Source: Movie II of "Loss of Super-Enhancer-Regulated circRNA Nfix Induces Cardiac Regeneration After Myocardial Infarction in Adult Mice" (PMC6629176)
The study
The authors examine circNfix, a circular RNA made from the Nfix gene, in heart muscle cells (cardiomyocytes) of mice. They lower or raise its level in culture and in living hearts, and test what this does to the cells and to hearts after a heart attack.

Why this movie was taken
Movies I and II are live recordings of cardiomyocytes isolated from 7-day-old mice and cultured. Cells were transfected either with an siRNA against the back-splice junction of circNfix or with a negative-control siRNA. The file has no caption or label, so which of the two treatments it shows is unsure. Red is tetramethylrhodamine ethyl ester (TMRE), a fluorescent dye that labels mitochondria in living cells. There is a single panel and no separate nuclear marker. The paper describes 24 h time-lapse recordings; the frame interval, the exact span of this file and the scale are not given.

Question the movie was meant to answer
What does a labelled cardiomyocyte do over the recording, and does it divide or not?

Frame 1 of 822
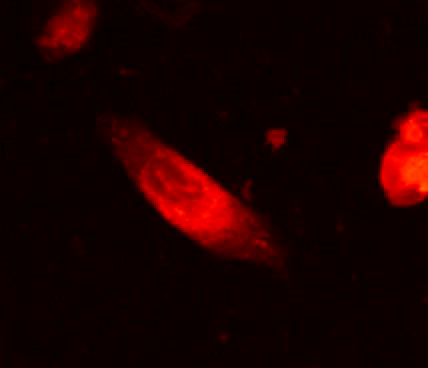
The central cell is a heart muscle cell in interphase, spread and energised. Its mitochondria hold TMRE, a cationic dye drawn in by the inner-membrane potential that respiration maintains, and they are packed densely through the cell body and thin out toward both tapered ends. Mitochondria cannot enter the nucleus, so the dim, sharply rimmed oval off-centre is most likely an intact nucleus. The faint signal across it probably comes from mitochondria above or below. I see only one such oval, but without a nuclear marker a second nucleus could be hidden under the dense mitochondria.

Such mitochondria normally supply ATP for contraction. In mice, cardiomyocytes largely leave the cell cycle during the first postnatal week, and many replicate DNA without cytokinesis and become binucleate. A 7-day cell therefore sits near the end of that window. The experiment asks whether lowering circNfix lets such cells divide; this cell may have received that siRNA or the control. Full division would require loss of the nuclear outline, rounding, a cleavage furrow and two separate daughters, and none of these is present here.

The neighbour at the edge is compact and much brighter, with a knob-like protrusion. It may be thick and poorly attached, stressed or in mitosis; one frame cannot decide.

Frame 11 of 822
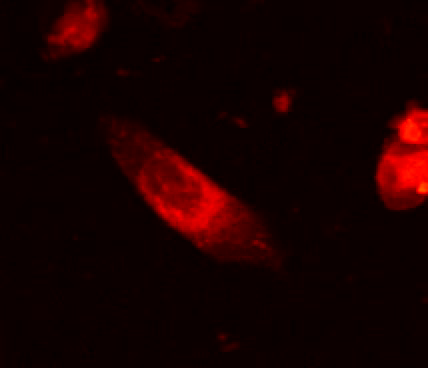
The central cardiomyocyte stays in interphase-like form while its mitochondria rearrange around the nucleus. Its tapered ends remain anchored and it neither rounds nor furrows, but the dense mitochondrial mass beside the nucleus has thinned. The mitochondria now form a collar around a larger dim area that reaches further toward the middle of the cell. Probably mitochondria that lay over or under the nucleus moved aside, exposing more of it. A shifted or enlarging nucleus, or a second one coming into view, would look similar, and so would a change of focus. The change appears in one step between repeated images, so its speed cannot be judged.

TMRE is also weaker through the cell body. Mild depolarisation is possible, but the bright neighbour has dimmed too, so bleaching, dye loss or focus could explain it. Retained signal argues against energetic collapse.

That neighbour's knob is now set off from its body by a darker cleft. This could be a bleb, an adhering cell or a constriction; a cleft alone does not show cytokinesis.

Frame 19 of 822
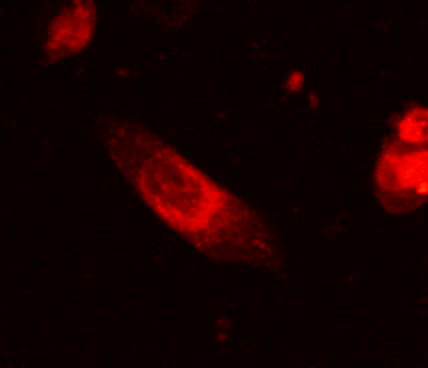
The central cardiomyocyte stays in interphase form, and its mitochondria keep the arrangement they had just taken up. The perinuclear collar and the dim nuclear area hold their place and outline while both tapered ends stay anchored, with no rounding or furrow. Because the larger dim area persists into a new image, a momentary focus error is less likely, though it still cannot be told whether one nucleus is exposed or two overlap. TMRE falls again, but only by about 7%, much less than in the first step, and the bright neighbour dims by the same fraction. A loss shared so evenly by two cells fits bleaching or dye leaving the dish better than failure of one cell's mitochondria.

The bright neighbour keeps its knob and cleft without visible deepening or separation, so nothing here supports ongoing cytokinesis; its thin, faint lower margin reaches slightly further out, perhaps by spreading or blebbing. The other neighbour, beyond the opposite end of the central cell, has narrowed and shifted slightly, probably by remodelling its attachments.

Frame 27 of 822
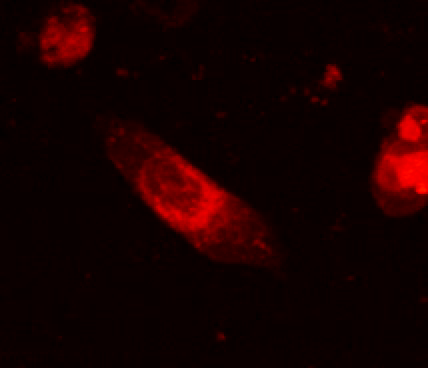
The central cardiomyocyte remains in interphase form: its perinuclear mitochondrial collar, dim nuclear area and anchored ends are essentially unchanged, and TMRE falls by only a couple of per cent. The cell is largely holding its membrane potential and shows no sign of preparing to divide.

The neighbour beyond its upper tapered end has changed most. It has lost its pointed lower end and become a compact, nearly round cell whose mitochondria are interrupted by several small dark gaps. It probably released an adhesion and cortical tension drew it in. Rounding also accompanies mitotic entry, but multiple gaps fit vacuoles or a patchy mitochondrial network as well as anything nuclear, and there is no furrow. Retained TMRE argues against death so far.

The bright neighbour is blebbing. The small bulge on the side of its knob swells into a larger, rounder and paler dome. Along its lower side the dense mitochondrial mass draws back while the cell margin moves outward, leaving a widening pale fringe. Membrane lifting away from the contents in two places favours blebs over an orderly cytokinetic constriction, though the knob itself could still be an adhering second cell.

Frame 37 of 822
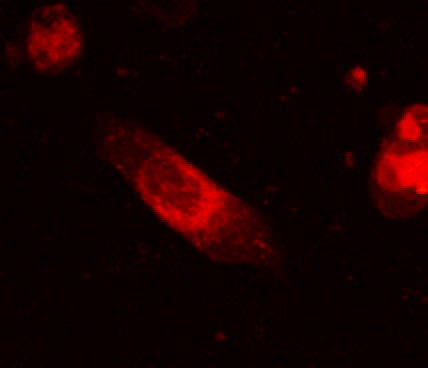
The central cardiomyocyte begins to push out a bulge at its upper end while its nuclear region stays in interphase form. A thin, faintly labelled fringe now swells from one flank of that end, leaving a shallow notch where it meets the cell body. Mitochondria are sparse in it. That would suit a lamella pushed out by actin, but the smooth outline without ruffles suits a bleb at least as well, in which pressure lifts membrane off a weakened cortex. The notch lies at the base of the bulge on one side only, so it is not a cleavage furrow. The perinuclear collar and TMRE level are nearly steady.

The rounded neighbour beyond that end has moved away and lengthened slightly, while nearby specks stayed put, so the cell itself moved. Its dark gaps have rearranged, which favours shifting mitochondria or vacuoles over a nucleus, though rotation or focus could contribute. A faint small body beside it moved too, so it is probably attached. No furrow has formed, so its rounding still reads best as weak adhesion.

The bright neighbour's pale side dome and lower fringe widen a little further, so two cells are now bulging at about the same time.

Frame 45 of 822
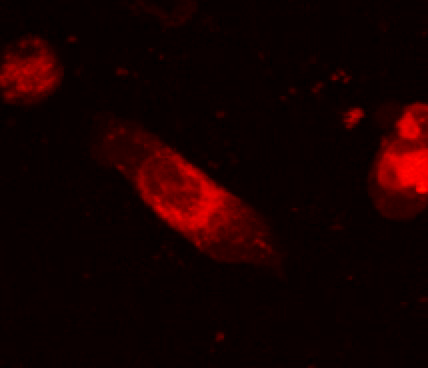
The central cardiomyocyte's upper bulge keeps growing while the cell remains in interphase form. The bulge fills with weak, even TMRE signal and its rounded edge reaches slightly further out, still without mitochondria or ruffles. That even filling favours a bleb inflated by cytosol, though a flat lamella cannot be ruled out. The notch looks deeper mainly because the bulge protrudes more, and the opposite flank has not pinched in. The perinuclear collar, dim nuclear area and TMRE level hold, so the swelling is local and nothing suggests division.

The rounded neighbour has shifted by more than half its own width and become nearly circular again. It shows no leading edge, and a small TMRE-positive body near the bright neighbour was also displaced in a partly similar direction. Drifting or rolling while weakly attached is therefore more likely than crawling. Its scattered gaps have given way to one main dark gap near its upper edge, set in a streaky mitochondrial mass. Rolling or mitochondrial rearrangement could produce this; a nucleus turned into view is possible. There is no furrow, and retained TMRE argues against death.

The bright neighbour barely changes.

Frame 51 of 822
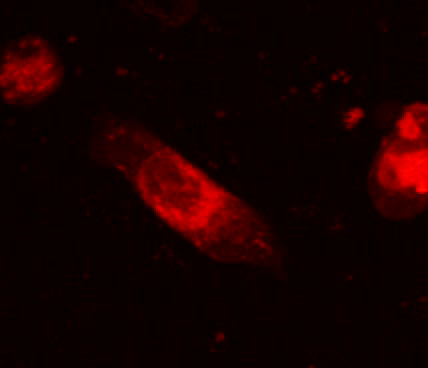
No cell visibly changed over this interval. The central cardiomyocyte keeps its interphase form: the perinuclear mitochondrial collar, the dim nuclear area, the upper bulge and its one-sided notch all match the previous frame, and TMRE retention is the same. The recently displaced round neighbour and the bright neighbour with the knob are equally still.

Mitochondria in living cells normally jiggle and shift, yet here even individual mitochondrial spots and loose specks stay in place, so this is probably one recorded time point held over several movie frames. The stillness therefore adds no independent evidence that the bulge has stopped growing, that the round neighbour has re-attached, or that membrane potential is stable over time. It leaves the earlier reading unchanged: the central cell is energised and attached, with no sign of mitotic entry or furrowing yet.

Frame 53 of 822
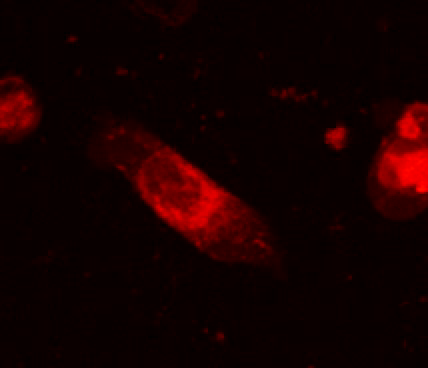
The round neighbour is being carried passively past anchored cells, which supports weak attachment as the cause of its rounding. In one step it moved more than half its width and partly left the field. The small TMRE-positive body near the bright neighbour and a loose cluster of specks moved in a broadly similar direction by different distances, while the central cardiomyocyte and many other specks stayed put. This fits drift in moving medium better than crawling or a stage shift. The round cell's main dark gap stays near its upper edge beside the streaky mitochondria, so it slid more than it rolled this time. The gap may be a nucleus or vacuole, and no furrow is visible.

The central cardiomyocyte keeps its perinuclear mitochondrial collar, dim nuclear area and TMRE level. Its upper bulge gains only a little and becomes more evenly filled. The cell therefore remains attached, energised and in interphase form, and the bright neighbour's knob and cleft are also unchanged.

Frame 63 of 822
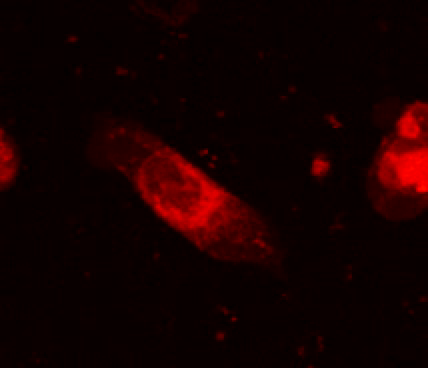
The round neighbour keeps drifting, which strengthens the case that it is weakly attached rather than crawling or rounding for mitosis. In one step it slid further along the same path and mostly left the field. The small TMRE-positive body near the bright neighbour moved in much the same direction but less far, as passive objects in moving medium would. Only the round cell's margin remains visible, still TMRE-positive, so its dark gap can no longer be followed and its fate may be lost to this recording.

The central cardiomyocyte resists that movement, so its adhesions are holding. Since the loose material moved, this is a genuinely new time point, yet the perinuclear mitochondrial collar, the dim nuclear area and even the brighter mitochondrial spots at both ends sit almost where they were. Its mitochondria are therefore rearranging little over this step, and TMRE has barely fallen. The upper bulge is at most marginally fuller. Nothing suggests rounding or a furrow, and the bright neighbour's knob and cleft are unchanged.

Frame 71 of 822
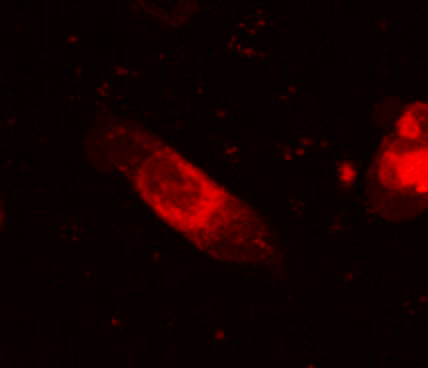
The central cardiomyocyte's upper bulge is still inflating slowly, and the cell is not preparing to divide. The bulge is slightly fuller, with a rounder, smoother edge overhanging the one-sided notch. The gain is small, but it continues the earlier trend, and the successive steps are getting shorter, as expected when rising membrane tension opposes the pressure filling a bleb. A spreading lamella would more often show ruffles and a flattening edge, so a bleb is now the better reading. The mitochondria have not followed into it: the spots at its base, the perinuclear collar and the dim nuclear area stay in place, and TMRE is unchanged. There is no rounding or furrow.

The weakly attached neighbour has almost left the field, with only a faint sliver of its margin remaining, so whether it ever divided cannot be learned here. The small TMRE-positive body now moved the opposite way, toward the bright neighbour, and loose specks were redistributed. Both are probably still moved passively, but by local eddies or repeated disturbances of the medium rather than the steady common drift I suggested. The bright neighbour keeps its knob and cleft.

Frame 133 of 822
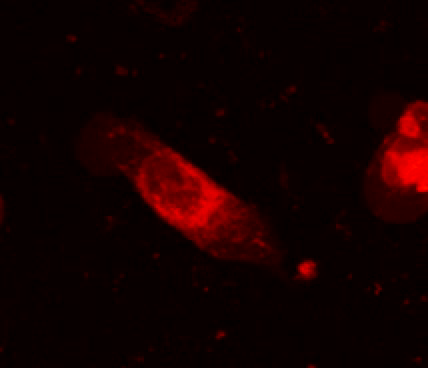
The central cardiomyocyte's upper end keeps swelling while the rest of it stays in interphase form. The protrusion grew gradually and without retracting into a smooth, rounded dome that takes in most of the former tapered tip, and mitochondria still have not entered it. Its rounded outline and even, weak signal fit a large, slowly growing bleb, where pressure lifts membrane whose hold on the cortex is weak. That could mean local stress rather than healthy spreading. Typical blebs expand for 10–30 s and are pulled back within another 1–2 min (PMC4632591), so one that grows through many successive images without retracting is unusual.

The bright neighbour's similar faint bulges also enlarge slightly as its dense mitochondrial mass shrinks a little, so both cells are probably blebbing. The central cell's perinuclear collar, dim nuclear area and TMRE level hold, arguing against general depolarisation or mitotic entry; no furrow forms.

The small TMRE-positive body wandered to the neighbour's margin, then away toward the central cell's lower end. This reversing path supports passive movement, with no lasting adhesion.

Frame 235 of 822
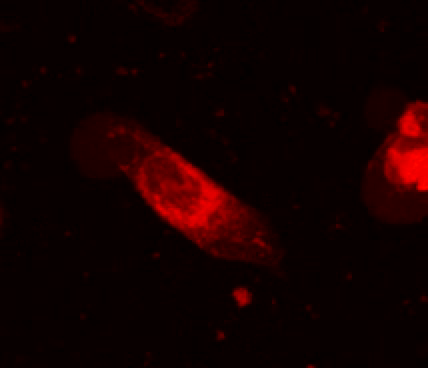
The central cardiomyocyte is still in interphase form, and its upper end now looks more clearly like a persistent bleb than a spreading lamella. The dome widens slowly into a smooth, nearly circular outline, without ruffles or retraction. Its weak, even TMRE signal fits cytosolic dye in fluid from which mitochondria are excluded. Ordinary blebs retract once actin and myosin rebuild the cortex beneath them; here that repair is probably failing, or the cell is slowly taking up water, so local injury is plausible. The perinuclear collar and TMRE still hold, so the mitochondria remain energised, with no rounding or furrow.

The bright neighbour's two faint bulges also enlarge slightly while its labelled mass stays compact, suggesting a stress shared by both cells.

The small TMRE-positive body drifted below the central cell's lower end early on, then stayed there, turning or changing shape, while loose specks kept shifting. It has probably caught on the substrate, so it may have gained a lasting attachment after all.

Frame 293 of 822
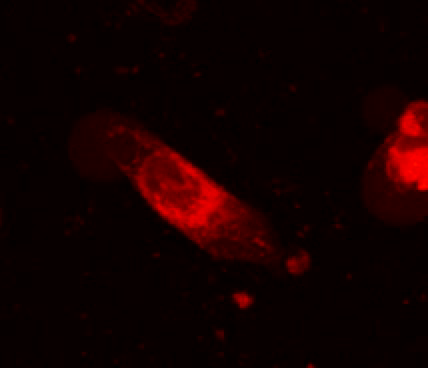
The central cardiomyocyte has not divided: the small round body now beside its lower tip is an arrival, not a daughter. It entered from beyond the field edge and reached the tip within a short part of the interval, while the cell neither rounded nor furrowed. That rapid jump fits a loose cell or large cell fragment carried by moving medium. Its patchy TMRE suggests some energised mitochondria, though nonspecific dye retention is possible. Nearness alone does not show adhesion.

The central cell's bleb widens only marginally and still neither retracts nor admits mitochondria, so cortical repair still seems to be failing there. At its base, mitochondria now outline a small rounded clearing more distinctly, perhaps a vacuole or displaced cytoplasm. The perinuclear collar and TMRE hold, so the injury, if that is what it is, remains local.

The earlier small body stays in place, only turning or changing shape slightly, which supports it having caught on the substrate. The bright neighbour's bulges barely grow.

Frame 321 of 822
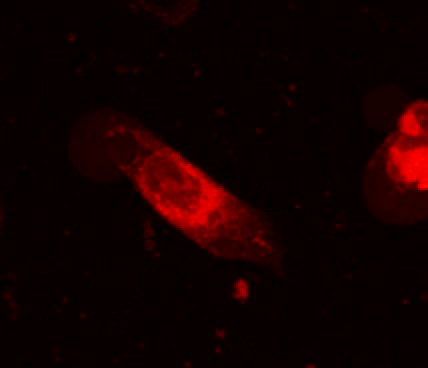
The round arrival did not adhere: it left the central cardiomyocyte's lower tip early in the interval, which supports passive transport and rules it out as a daughter. An elongated body then appeared briefly between the cell and the bright neighbour, perhaps the same one, followed by very bright granule clusters that came and went. These are probably fragments of dying or damaged cells carried by the medium; their brightness may reflect dye binding or autofluorescence rather than energised mitochondria. The older small body only shifts and turns, as expected if tethered.

The central cell stays anchored and in interphase form. The thin, faint process at its lower tip is exposed again now that the arrival has gone. It was there before the arrival came, so it is a standing extension or retraction fibre rather than new growth. The small dark gap below its perinuclear mitochondria also persists, perhaps a vacuole. TMRE holds, and its bleb and the bright neighbour's bulges scarcely change over this short interval, without retraction. No furrow forms.

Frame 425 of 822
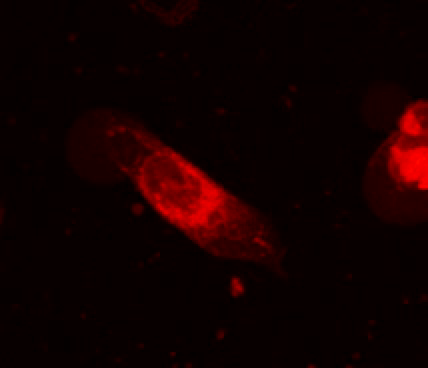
The central cardiomyocyte remains in interphase form, and its bleb goes on swelling slowly. Its diameter grows by about 7%, and it still neither retracts nor admits mitochondria, so the cortex beneath is probably not being rebuilt and no lasting balance of pressure and tension has been reached. At the bleb's base, the mitochondria that separate the small clearing from the nuclear collar begin to thin. The collar and its TMRE level hold, so any damage is still confined to that end. The rounded gap below the collar persists, and faint ring-like spaces beside it are slightly clearer, perhaps vacuoles or mitochondria rearranging around cytoplasm.

The process at the lower tip is more distinct and slightly forked. This fits a real cell extension, though a retraction fibre left as the margin draws in would look similar.

A small, round, TMRE-positive body moved along the flank early on, then settled just beside the cell and stayed. It has probably caught on the substrate; it is far too small to be a daughter, and no furrow or rounding preceded it. The bright neighbour's bulges are nearly unchanged.

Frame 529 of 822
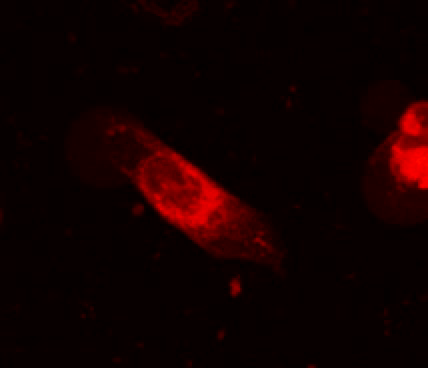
The central cardiomyocyte stays undivided, but its upper end is losing TMRE signal. The bleb's weak, even signal drops by about a fifth while its diameter hardly grows, so dilution by incoming water cannot explain most of the loss. Cytosolic TMRE depends on the plasma-membrane potential, so partial depolarisation there is possible; slow loss of dye would look similar. At the bleb's base, the band of mitochondria between the clearing and the nuclear collar thins further, by withdrawal or by local depolarisation. The collar and the lower end stay as bright as before, which makes a focus change or general bleaching a poor explanation. The bleb still neither retracts nor takes in mitochondria, so cortical repair probably remains absent. The bright neighbour's upper bulge also fades, which fits a shared stress, while its larger lower bulge holds its size.

The mitochondrial collar and the rounded gap below it persist, so there is no sign of general mitochondrial depolarisation or mitotic entry. The lower process looks shorter and fainter, but its visibility varies, so retraction is uncertain.

The round body beside the flank has stayed put, supporting capture on the substrate. Other small round bodies passed the neighbour and vanished, as passively carried fragments would.

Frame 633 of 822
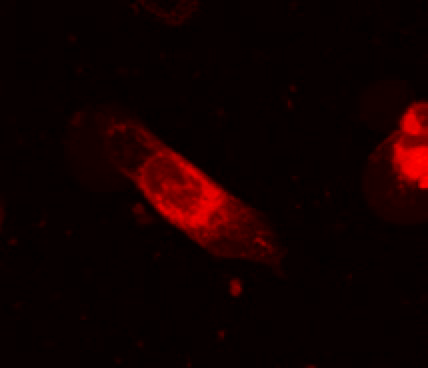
The central cardiomyocyte is still in interphase form and has not divided, while its upper end goes on emptying. The clearing at the bleb's base widens toward the nucleus as the band of mitochondria that separated them loses about a third of its signal, leaving mitochondria mainly along the two margins of that end. Organelles may be withdrawing, fluid or a vacuole may be displacing them, or those mitochondria may be depolarising in place. The perinuclear collar and its TMRE level hold, so the change stays local. The bleb remains unrepaired and fades further. Its faint lower edge seems to creep out, but it is now so close to background that this growth is uncertain.

The lower process is visible again at about its earlier length, so the retraction I raised last time is not supported.

A faint body appeared near the flank midway, wandered, and ended beside the captured round body, as a carried fragment would. Another now lies at the bleb's upper margin; it came suddenly, so it is probably debris rather than mitochondria entering the bleb. The bright neighbour's knob and cleft persist without separation, although its labelled mass has shifted slightly inside.

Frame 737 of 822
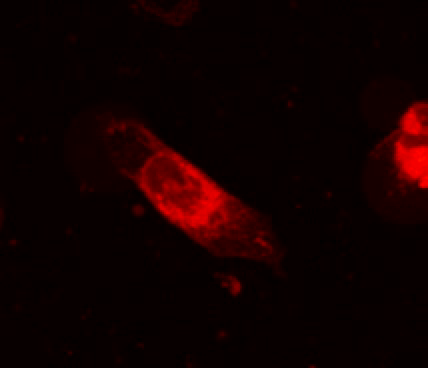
The central cardiomyocyte remains undivided and in interphase form, and the emptying of its upper end reaches the nuclear collar. Little of the mitochondrial band that once crossed between bleb base and nucleus remains; mitochondria line the two margins of that end around a granular, dim interior. Meanwhile the collar, the gap below it and their TMRE level persist with the lower process, so the main mitochondrial mass stays energised and the cell anchored. The bleb neither retracts nor fills with mitochondria, which suggests the cortex beneath remains unrepaired. Whether it still swells cannot be told, because its fading edge is no longer resolved from background in the compressed movie.

The body at the bleb's upper margin was gone early in the interval, which supports debris rather than mitochondria entering. The faint wanderer beside the captured round body also moved away and was lost, so it had not adhered, while the captured body stayed. Late on, the tethered body below the cell gained a granular side arm, probably a drifting fragment cluster sticking to it, though a change in its own shape is possible.

The bright neighbour keeps its knob and cleft without separating.

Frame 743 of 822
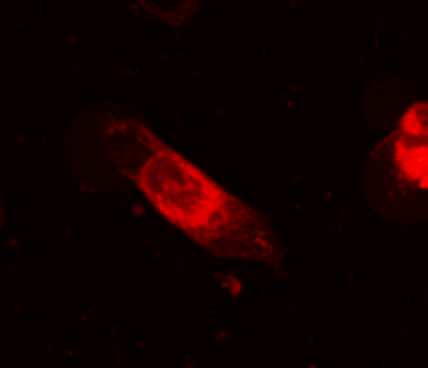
No cell visibly changed over this short interval. The central cardiomyocyte is still undivided and in interphase form: its perinuclear mitochondrial collar, the gap below it, the bleb outline and the lower process all match the previous frame, and its TMRE level is the same. The bright neighbour's knob, cleft and bulges match too.

Even the fine mitochondrial texture, the loose specks and the granular side arm on the tethered body are unchanged. Living mitochondria normally shift and the loose material here has often moved, so this is probably the same recorded time point held over several movie frames. The match therefore adds no new evidence that the bleb has stopped swelling, that the side arm is firmly stuck, or that membrane potential is stable. The reading stays as it was: an anchored cell with energised mitochondria around its nucleus, a probably unrepaired bleb beside an emptied upper end, and no rounding or furrow.

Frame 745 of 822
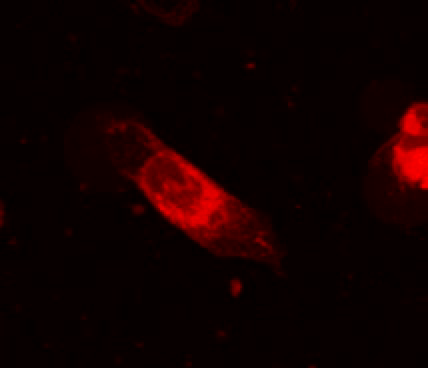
The central cardiomyocyte stays undivided and anchored while loose material around it moves again, so this is a new time point. Its perinuclear mitochondrial collar, the gap below it and the TMRE level all hold across it, which modestly supports stable mitochondrial polarisation around the nucleus, as the repeated image before could not. The bleb is still present, but its edge is too faint to say whether it has stalled. There is no rounding or furrow.

The tethered body below the cell has lost its granular side arm in a single step and is a compact oval again. The arm was therefore probably a passing fragment cluster that never stuck firmly, although the body could have turned or folded it in.

In the bright neighbour, the labelled mass shifts slightly within an almost fixed outline, and the strand along the lower bulge's upper margin becomes a smoother arc. Its mitochondria and cytoplasm are probably being redistributed, or the cell has turned a little. The cleft persists without deepening, so cytokinesis remains unsupported.

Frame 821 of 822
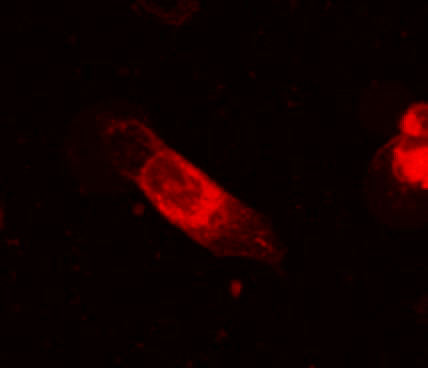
The central cardiomyocyte reaches the end of this record undivided and in interphase form. Its perinuclear mitochondrial collar and TMRE level persist while loose fragments keep moving past, so its stillness is not just a repeated image. At the bleb's base, the cleared upper end is still framed by mitochondria along its margins. The bleb never retracted or filled with mitochondria, so its cortex probably was never rebuilt; it fades a little more, yet the mitochondria around the nucleus stayed polarised.

Strings of small round granules appeared beside the flank, then near the bleb, and vanished. They are probably carried cell fragments, or one fragment recorded repeatedly as it moved.

The cell at the upper field edge holds its place with a TMRE-positive network, as it has from the start, so it is not the earlier drifter. A faint sliver remains at the side edge where that round cell left, so it may have lodged there, just out of view.

The bright neighbour's cleft never completed a separation. One undivided cell fits the control, since loss of circNfix raised cardiomyocyte proliferation in the published work (PMC7398957), but it cannot identify the treatment, as many siRNA-treated cells may not divide either.

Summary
The central heart muscle cell keeps mitochondria packed around its nuclear region, where TMRE accumulates according to membrane potential. It begins spread and tapered (frame 1). By frame 11 the mitochondria form a collar around a larger dim area, probably one nucleus or two overlapping ones. TMRE in the cell body drops by about a fifth there and a little more by 63, then stays within a few per cent to the end. The anchored ends persist.

The upper end changes most. A smooth bulge appears by frame 37, becomes a dome by 133 and still grows at 529, when it is about a third of the cell's length across. After about 600 its edge is too faint in this compressed file to follow. It stays almost free of mitochondria and never retracts, which fits a bleb whose cortex is not rebuilt. From about 321 the band of mitochondria between the bleb's base and the nucleus thins, and by 737 that end is a clearing lined by mitochondria.

The bright neighbour's bulges begin to swell by 27 as its dense mass shrinks. The round neighbour drifts almost out of the field (45–71) and may have lodged at the side edge, where a sliver persists.

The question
The central cardiomyocyte does not divide in this recording. It stays attached, keeps its dim nuclear area and mitochondrial collar, and grows a persistent bleb. No frame shows rounding, a cleavage furrow or a pair of daughters, and the bodies near its tip and flank arrived from elsewhere. The bright neighbour's cleft never completes a separation.

The paper's companion movie shows what a positive case looks like: a cell elongates, its mitochondria gather around separate dim ovals, and by the end a gap parts it into bodies lying apart. Lowering circNfix raised cardiomyocyte proliferation in the published work (PMC7398957), so this file fits the control and the companion the siRNA. That is inferred from outcome alone, with one cell each and no label.

The movie answers clearly for cytokinesis in this cell, but only partly overall. Without a nuclear marker it cannot exclude DNA replication or a second nucleus. A new image comes about every 8–9 frames, some 95 in all; if they span the paper's 24 h, that is one per roughly 15 min, so a brief rounding between images could be missed but not a completed division.

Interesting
1. Blebs appear in two cells within the first few images (27–37), while TMRE is falling in both, and never retract. Typical blebs expand in 10–30 s and retract within 1–2 min (PMC4632591); these last through almost the whole record. Their signal fades from 425 with little growth, so dilution by water is not enough; loss of plasma-membrane potential or dye could contribute. Blebbing with swelling marks oncosis (PMC11393741), and lit TMRM, a close relative of TMRE, produces damaging oxygen species in heart cells (PMC9146742), so phototoxicity at the start is plausible. I am moderately confident of blebbing, less of its cause. Image actin and a membrane-impermeant dye while varying light dose and osmolarity.

2. Mitochondria in the collar and lower end hardly move: their pattern shifts by no more than about 1% of the cell's length from frame 1 to 821, even as debris moves. Adult cardiomyocyte mitochondria are held between myofibrils (PMC7773778), but this young cell may instead be arrested or dying, with TMRE partly retained nonspecifically. "Energised" is therefore provisional. Confidence in the stillness is high, in its cause low. Add an uncoupler such as FCCP at the end, and record calcium and beating.

3. The clearing at the bleb's base widens until it meets the nuclear collar (321–737). Withdrawal of mitochondria, a growing vacuole or fluid, or local depolarisation could each do this; its slow growth and granular interior make a second nucleus less likely. Confidence is low. A potential-independent mitochondrial label and a live DNA dye with confocal stacks would decide.

